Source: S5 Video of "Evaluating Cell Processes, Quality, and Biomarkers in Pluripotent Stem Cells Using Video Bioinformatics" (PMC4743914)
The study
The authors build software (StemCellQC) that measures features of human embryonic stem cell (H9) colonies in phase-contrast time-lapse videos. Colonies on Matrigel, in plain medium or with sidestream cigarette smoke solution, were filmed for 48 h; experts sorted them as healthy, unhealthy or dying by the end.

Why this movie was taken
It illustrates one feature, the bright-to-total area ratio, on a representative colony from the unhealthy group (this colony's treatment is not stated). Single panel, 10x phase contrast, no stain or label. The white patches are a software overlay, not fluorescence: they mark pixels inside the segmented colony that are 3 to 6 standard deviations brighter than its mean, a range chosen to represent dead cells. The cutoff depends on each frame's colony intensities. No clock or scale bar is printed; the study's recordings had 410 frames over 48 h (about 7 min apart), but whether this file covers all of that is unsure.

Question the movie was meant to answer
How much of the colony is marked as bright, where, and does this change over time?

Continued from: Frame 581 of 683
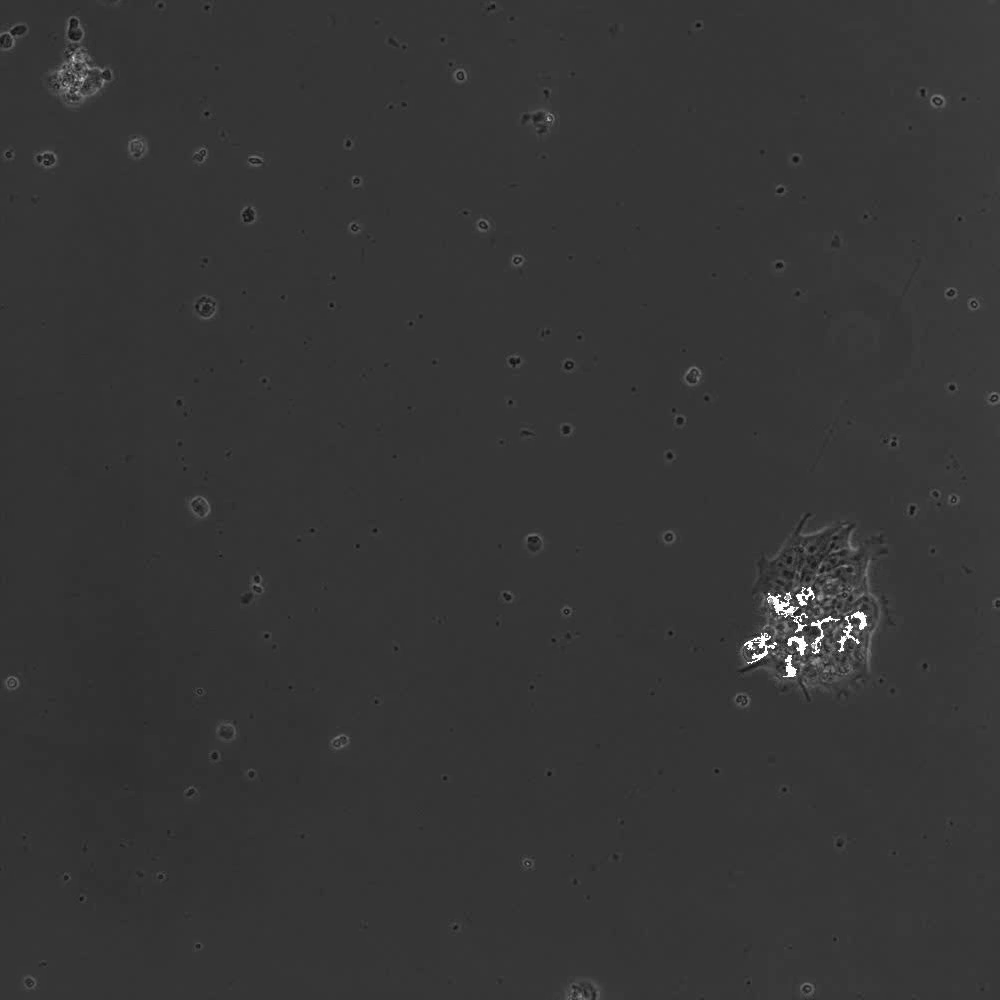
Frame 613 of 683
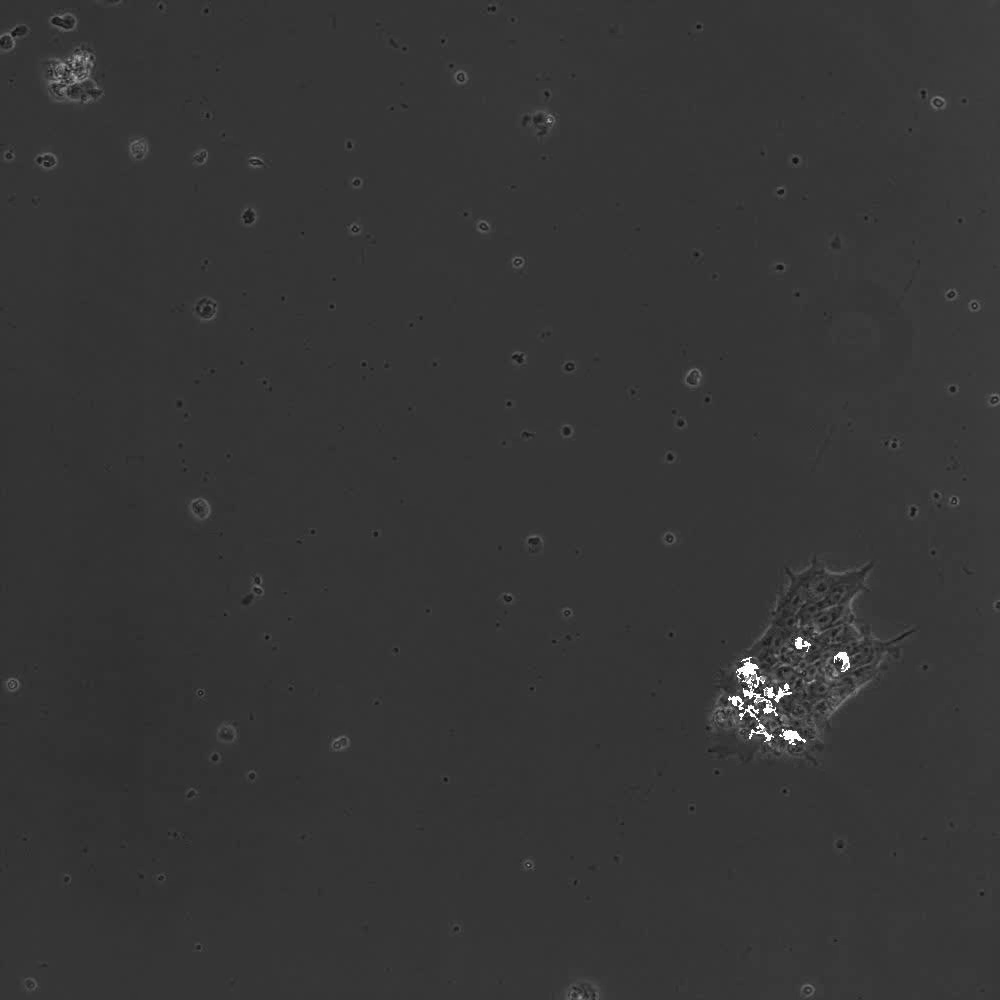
The colony advances again as a flatter joined sheet, its footprint growing by about a sixth. Its front opens a thin, ruffled margin, probably a lamellipodium built by branched actin, and covers the spot where a small round body lay, which was probably picked up or overrun. A side process grows, forks and slims to a spike with taut edges beside it, so its adhesions now resist actomyosin pulling. The rear narrows and draws forward, then re-forms spiky corners. Many inner cells now show dark spots, probably nuclei or nucleoli, as the sheet thins.

The marked area rises to about 14%, drops to a few streaks of 2%, rises again, and ends near 6%, mostly among crowded cells near the front, with a crescent on one round cell further back. The returned cell shows as a round body with little mark at the low point, still at the margin, confirming that losing its mark does not mean losing the cell. These swings still do not measure accumulating death, though some rounded cells could be dying.

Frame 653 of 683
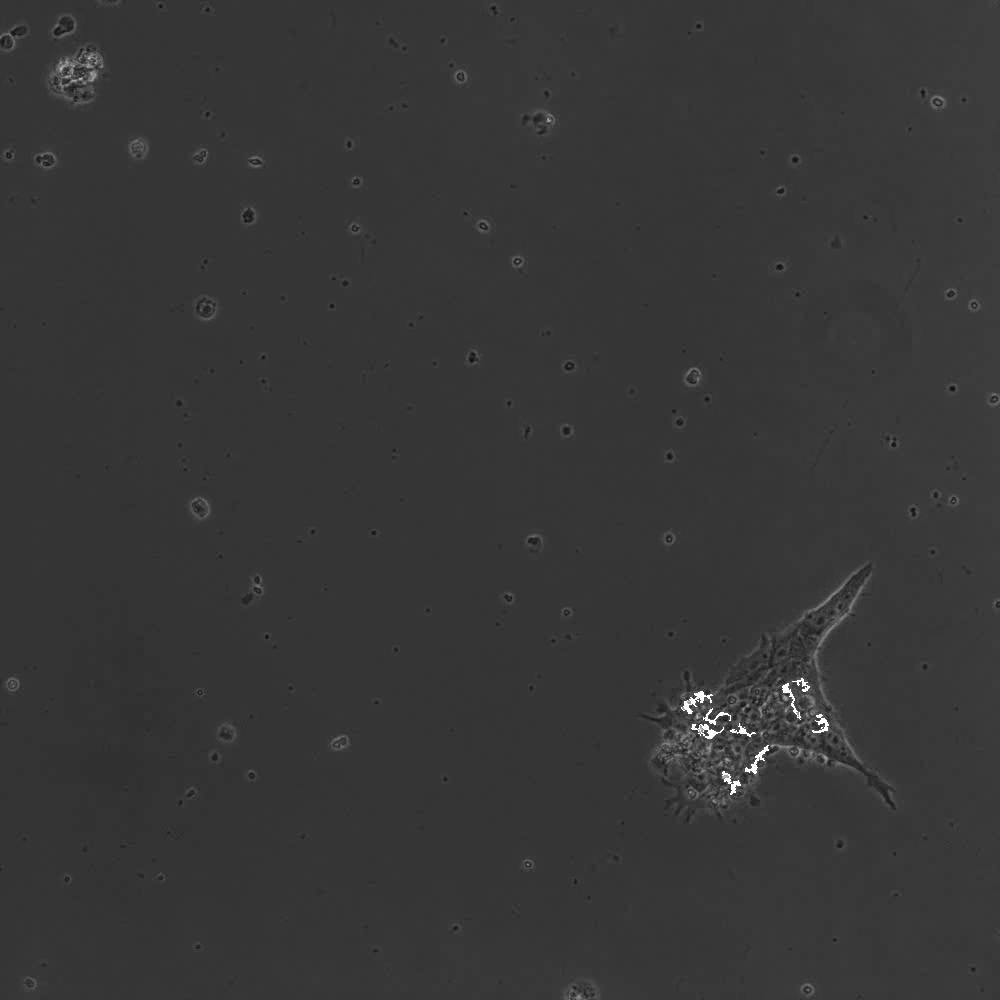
The colony pulls itself between three anchor regions while its front keeps advancing. One rear corner holds its place on the matrix while the other draws in, so the rear becomes a long, narrow tail as the body moves away. At the front, finger-like spikes spread ahead of a crowded, granular lobe. The old side process shortens, so I overstated its grip in my last note. That flank then grows a new, thicker process with a ragged tip, probably actin-driven, and the edge between it and the tail becomes deeply curved and taut under actomyosin tension. The sheet stays joined throughout.

The marked area shrinks overall from clumps to scattered arcs. Strips along the straight flank and later the tail come and go, again fitting edge effects. Arcs persist around rounded cells near the curved flank, yet much of the crowded front lobe ends unmarked, so the signal does not consistently track crowding either. Some rounded cells could be dying, but no clear shedding is visible.

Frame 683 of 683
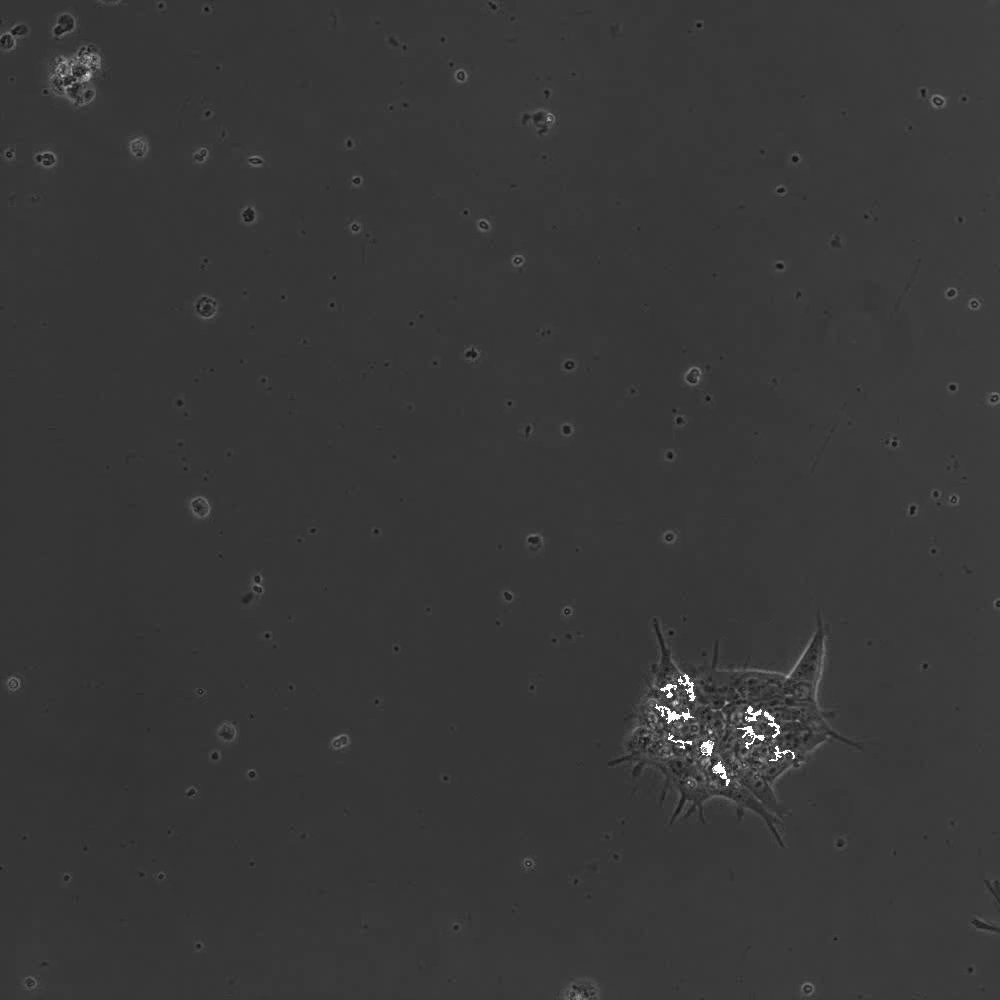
The colony lets go of its long rear tail and thick flank process, and becomes a compact, many-cornered sheet. The process shortens first; the tail stretches thin, then draws in quickly, probably because its adhesions yielded to actomyosin tension. The deeply curved flank between process and front fills in as the body broadens. Spikes then open around the rim, and two corners extend again with a straight, taut edge between them, so the released margins can still protrude and grip. The cells stay joined and no shedding is clear.

The marked area swells midway, falls back and ends as arcs and small clumps around interior rounded cells, still a minority of the colony. A brief mark on the stretched tail again fits an edge effect. Across the movie the signal shifts and fluctuates without steadily accumulating: it reports rounding, thickening and edges, with some death possible but unproven. At the end the colony is still cohesive and active, though that alone does not make it healthy. Another spiky, attached cell or colony enters the field edge.

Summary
The colony is a joined sheet of H9 stem cells. Its shape probably reflects actomyosin contraction working against matrix adhesion and actin-driven protrusion, with cell-cell junctions spreading the tension. The file's 683 frames look like the 410 recorded images stretched for playback (every fifth step, sampling alternate frames, shows a larger change, and the ratio fits 25 over 15 frames per second), so it probably spans the full 48 h at about 4 min per frame. The colony begins spread and taut (frame 1), pushes out and loses a front (21–25), then compacts, with round cells or blebs crowding its rim (111–193, about 8–14 h). A nearby spindle cell rounds early in 111–193 and never re-spreads; a clump leaves the rim and is taken back. The colony polarises (209), becomes a blunt cluster (241), then re-spreads into a two-ended sheet (293, about 21 h). It moves toward one end (341) and captures an isolated cluster (by 411). Its long process then recoils, and it advances on a new front (445–511). A tethered rounded cell left behind by 511 is back at the margin by 567. It trims its protrusions (577), with little change in size, advances anchored at several corners (581–653), and ends as a larger, cohesive, many-cornered sheet (683).

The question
Largely answered for amount, place and time. The marked fraction, measured against my own outline of the colony, is about 2% at the start (frame 1) and zero at 23, when the whole image brightens briefly. It spreads around the rim to 10–20% for much of 45–193, then settles to about 4–10% from 265 on. Two brief peaks just under a third, at 209 and 577, vanish within a few frames while the footprint barely changes; they partly cover tissue of ordinary brightness, so they are probably cutoff or outline effects. It ends near 5%, as small interior arcs (683). So it rises during compaction and falls after re-spreading, without building steadily. Marks sit mostly on rounded, crowded or thick regions, with some edge strips. The movie does not show how much is death: marks vanish without shedding, many round bodies stay unmarked, and one tethered cell's mark switches on and off (477–567) while it stays bright.

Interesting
1. The colony compacts and later re-spreads (111–293). The study's example healthy colony (S3 Video) also rounds up and re-spreads, while its dying one (S6 Video) compacts and stays compact. So failing to re-spread might mark decline better than compaction itself. The shapes are clear; the rule is a guess from one colony each. Test by scoring re-spreading in many colonies, with and without blebbistatin or a ROCK inhibitor. In other work, myosin II inhibition or laminin stops reversible blebbing in these cells (PMC6414319).

2. The isolated cluster ends up at the colony, while the lone spindle cell rounds and stays round. Contact might rescue weakly attached cells. The contact is clear, but junction formation and rescue are unproven, with one example each. Test with E-cadherin and caspase reporters, and by blocking E-cadherin.

3. The colony's footprint grows about 2.5-fold from frame 1 to 683, although experts classed it as unhealthy; the example healthy colony grows about as much (roughly 2.2-fold) and the dying one roughly halves. Division, flattening and captured cells could all contribute, and I saw no clear division. The increase is real, the cause uncertain. Test by counting nuclei with H2B-GFP, measuring height, and adding a death dye.

